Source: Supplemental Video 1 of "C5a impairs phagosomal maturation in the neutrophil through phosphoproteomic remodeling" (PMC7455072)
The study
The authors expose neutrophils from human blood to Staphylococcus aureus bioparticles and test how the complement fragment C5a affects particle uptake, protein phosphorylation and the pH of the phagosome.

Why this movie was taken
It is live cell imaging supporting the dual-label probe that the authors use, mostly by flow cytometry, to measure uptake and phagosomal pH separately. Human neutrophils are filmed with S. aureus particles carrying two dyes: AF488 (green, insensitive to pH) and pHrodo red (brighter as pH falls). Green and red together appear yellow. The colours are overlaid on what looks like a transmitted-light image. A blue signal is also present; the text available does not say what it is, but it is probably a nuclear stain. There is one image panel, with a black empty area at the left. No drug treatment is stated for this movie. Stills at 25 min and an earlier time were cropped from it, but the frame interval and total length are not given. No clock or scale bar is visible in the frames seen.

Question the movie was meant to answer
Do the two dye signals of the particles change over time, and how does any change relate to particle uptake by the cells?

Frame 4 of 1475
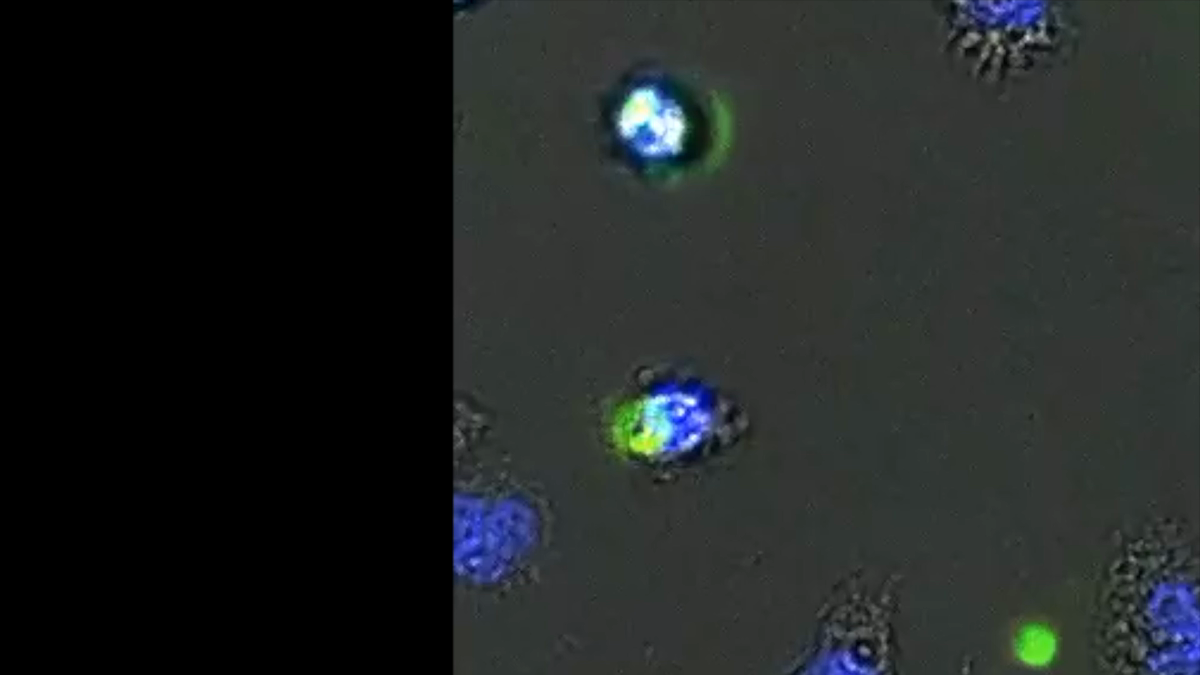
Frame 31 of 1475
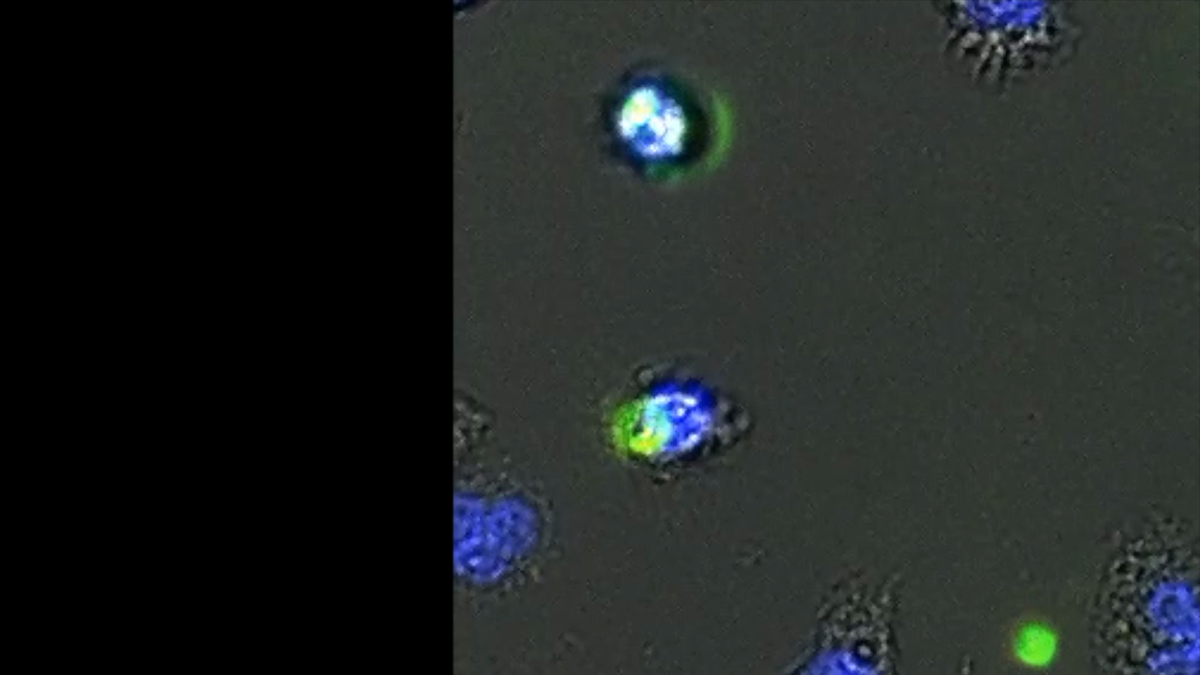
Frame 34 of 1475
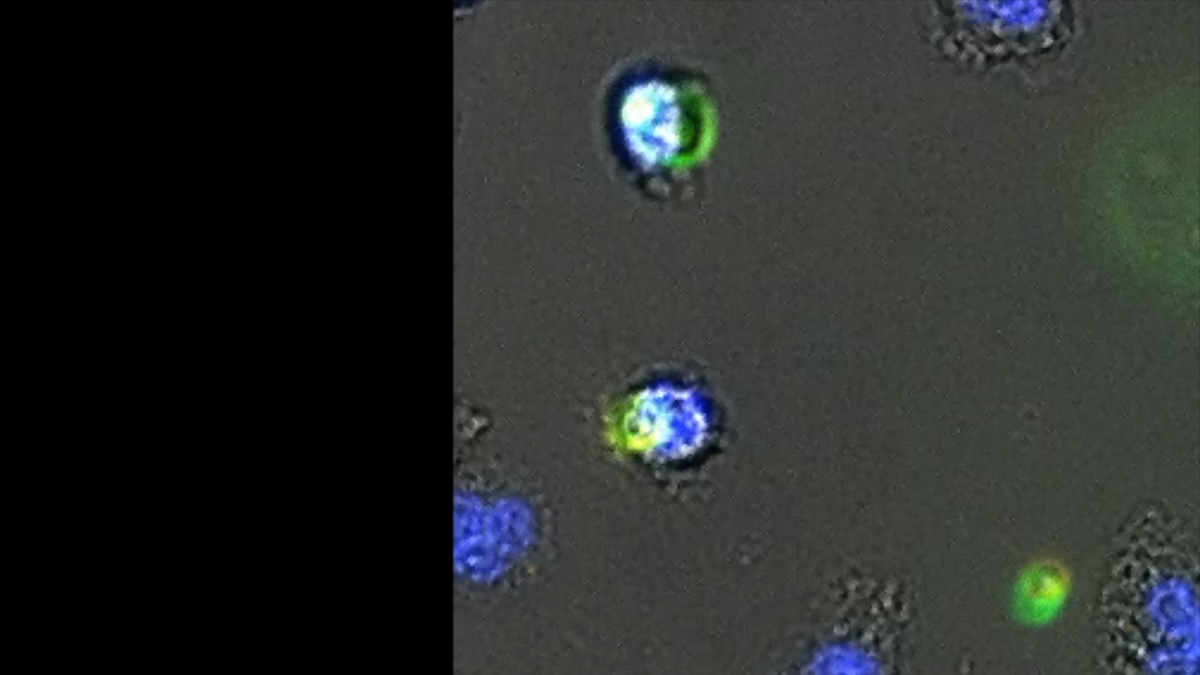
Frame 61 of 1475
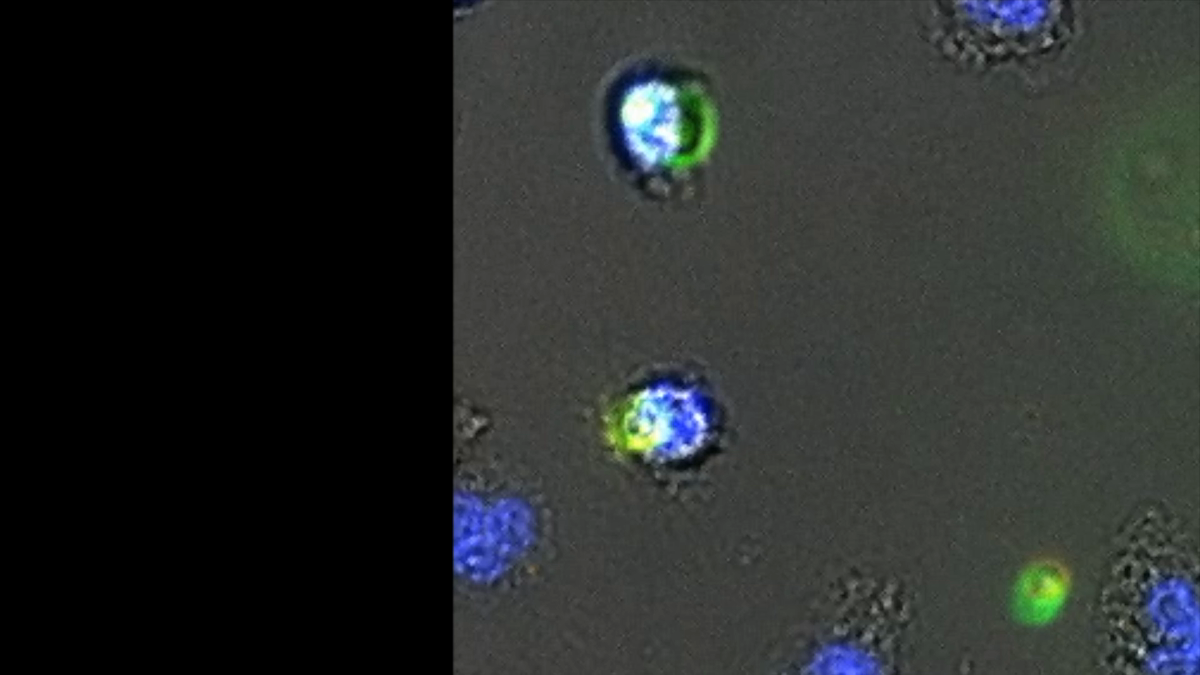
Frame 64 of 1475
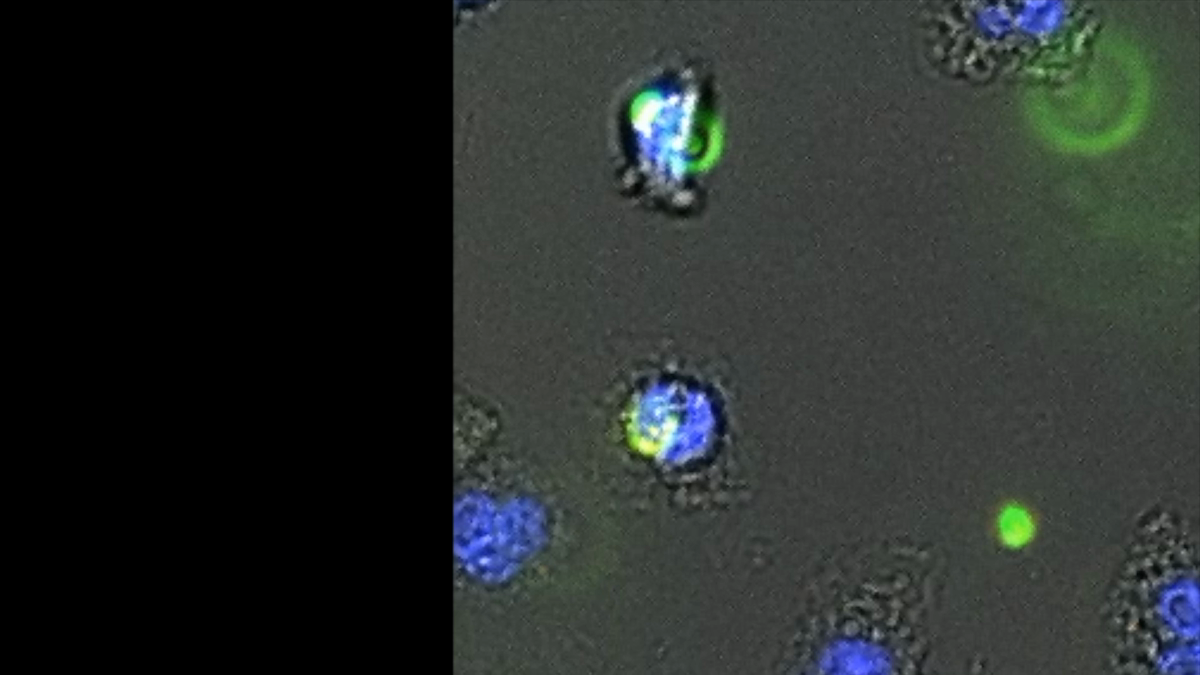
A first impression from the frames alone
The two cargo-bearing cells start rounded and each spreads as its own cargo gains pHrodo. At the start the central and upper cells are compact while the cells without visible cargo are already spread. The central cell flattens over frames 64 to 124 while its cargo gains pHrodo. The upper cell stays rounded until its large cargo gains pHrodo, then extends a lamella by about 298 to 364. The sequence repeats in two cells at different times, so a global stimulus explains it poorly. I infer that membrane and actin committed to engulfment may be freed for spreading once the phagosome seals, or that both follow a shared signal. Two late-settling cells that spread and acidify on one arrival clock would look the same, and flattening also changes the focus of the cargo.

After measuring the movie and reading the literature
Neutrophils without visible particles spread on the same schedule
One of two particle-carrying neutrophils clearly flattens while its particle turns from green to yellow, but two of three measurable neighbours with no visible particle flatten over the same minutes, so this movie gives no evidence that spreading is tied to a particle becoming acidic.

The claim needs four tests: spreading in both cargo cells, a pHrodo gain in both, no matching spreading in cells without cargo, and a tighter match of each cargo with its own cell than with others. All four came out against it or were incomplete. Tests that would decide cause (raw channels, many uncropped cells, blocked acidification, a sealing marker) cannot be run on this one composite movie.

The window covers about 12 one-minute images. Both cargo cells do start compact. With touching neighbours separated, the central cell grows 1.75-fold, half of it by about minute 3, while the upper cell grows only 1.13-fold. The upper cell does flatten, losing its bright halo and putting out a small lamella from about minute 8-9, but stays compact.

Of three measurable cells with no visible cargo, one was already spread, as the first reader said, and then shrank. The other two started compact and doubled their visible footprint at minutes 2-5. They are cropped and partly move into view, and the cell-to-nucleus ratio does not confirm spreading in the upper-right cell, but width and lamella depth grow. No yellow pixels appear inside either; cargo outside the frame remains possible.

The upper cell's cargo shows a credible pHrodo gain: red rises many-fold while green changes much less. The central cell's does not: red is nearly flat and green falls two- to threefold, at narrow and wide apertures. Focus, shape and display clipping may contribute, and clipping could hide a gain. Free particles can also look yellow.

Each cargo's colour correlates with its own cell's area (0.80 and 0.74), but equally or better with the two neighbours (0.93 and 0.90; 0.90 and 0.77), and minute-to-minute changes do not correlate with the own cell (0.14 and 0.00). Shared upward trends are enough to explain this.

What is seen is one cargo cell and two apparently empty cells spreading together, and one loaded cell flattening late and incompletely. I infer ordinary spreading of plated neutrophils, which needs no particle. Why they spread, and whether sealing or pH matters, is untested. The paper prints the same two cells in Supplemental Figure 7C-E but uses them only for the pHrodo rise. The nearest work, PMC6471475, treats spreading and uptake together without acidification timing. Nothing new is left that this movie supports.

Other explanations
1. Phagosome sealing frees membrane or actin (finder's idea), about 5%. For: in the upper cell (1 of 2) R/G passes half at img 7, before the lamella and halo loss at img 8-14. Against: 1.13x growth only; own-cell correlations no better than with topR or botM; no step-wise correlation; sealing is not visible.
2. A heavy cargo load keeps a cell compact (upper cell: at least three bodies), about 35% as a contributor that may coexist with the best explanation. For: 1 of 1 heavily loaded cell stays compact. Against: n = 1; poor adhesion would look the same.
3. Focus, shape or display clipping produces part of the central cell's green-to-yellow change, about 65% for that cell. For: red nearly flat, green down two- to threefold at narrow and wide apertures. Against: red doubles from img 2 to img 7. Unlikely for the upper cell, where red rises many-fold and green does not.
4. Late settlers on one arrival clock: not distinguishable here; also gives no cargo-spreading link.
5. Repeated frames or movement into view: repeats only reduce the time points; movement explains part of the edge-cell growth, but width and lamella depth also grow.

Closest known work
Nearest: PMC6471475 (opened in passages), a review of neutrophil spreading and phagocytosis as two rapid shape changes sharing a Ca2+/calpain membrane-release mechanism. Same: spreading and uptake in one cell type. Differs: no acidification timing in the passages read.
PMC5575107 (opened in passages): surface wrinkles supply membrane for phagosome completion and for spreading. Same: the shared reservoir behind the finder's idea. Differs: the passages read do not test spreading after sealing.
PMC10952784 (opened in passages): same group's review covering progressive phagosome acidification. Differs: no link to spreading in the passages read.
PMC3551912 (opened in passages): single-neutrophil phagocytosis held by micropipette. Differs: no substrate spreading.
PMC5564471 (abstract only): ratiometric phagosomal pH imaging in neutrophils. Differs: no spreading in the abstract.
Left as new: nothing that this movie supports. Seven searches found no paper tying acidification onset to re-spreading, but the movie does not show that link either.

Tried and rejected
Box-only footprint: central area near 49,000 px from img 6 rejected because the mask merged with the bottom cell; replaced by separated masks. Raw colour as a pH readout: rejected for the central cell. Cell/nucleus area ratio for edge cells: not usable because the nucleus moves into view; it stayed near 5-7 in topR, so it does not itself show spreading there. topR depth at img 10 (164 px) is an outlier, probably a joined free particle. The mask also reports shrinkage (botR), so it does not simply find growth everywhere. Not possible here: raw channels, many cells, uncropped controls, blocking acidification, a marker of sealing.

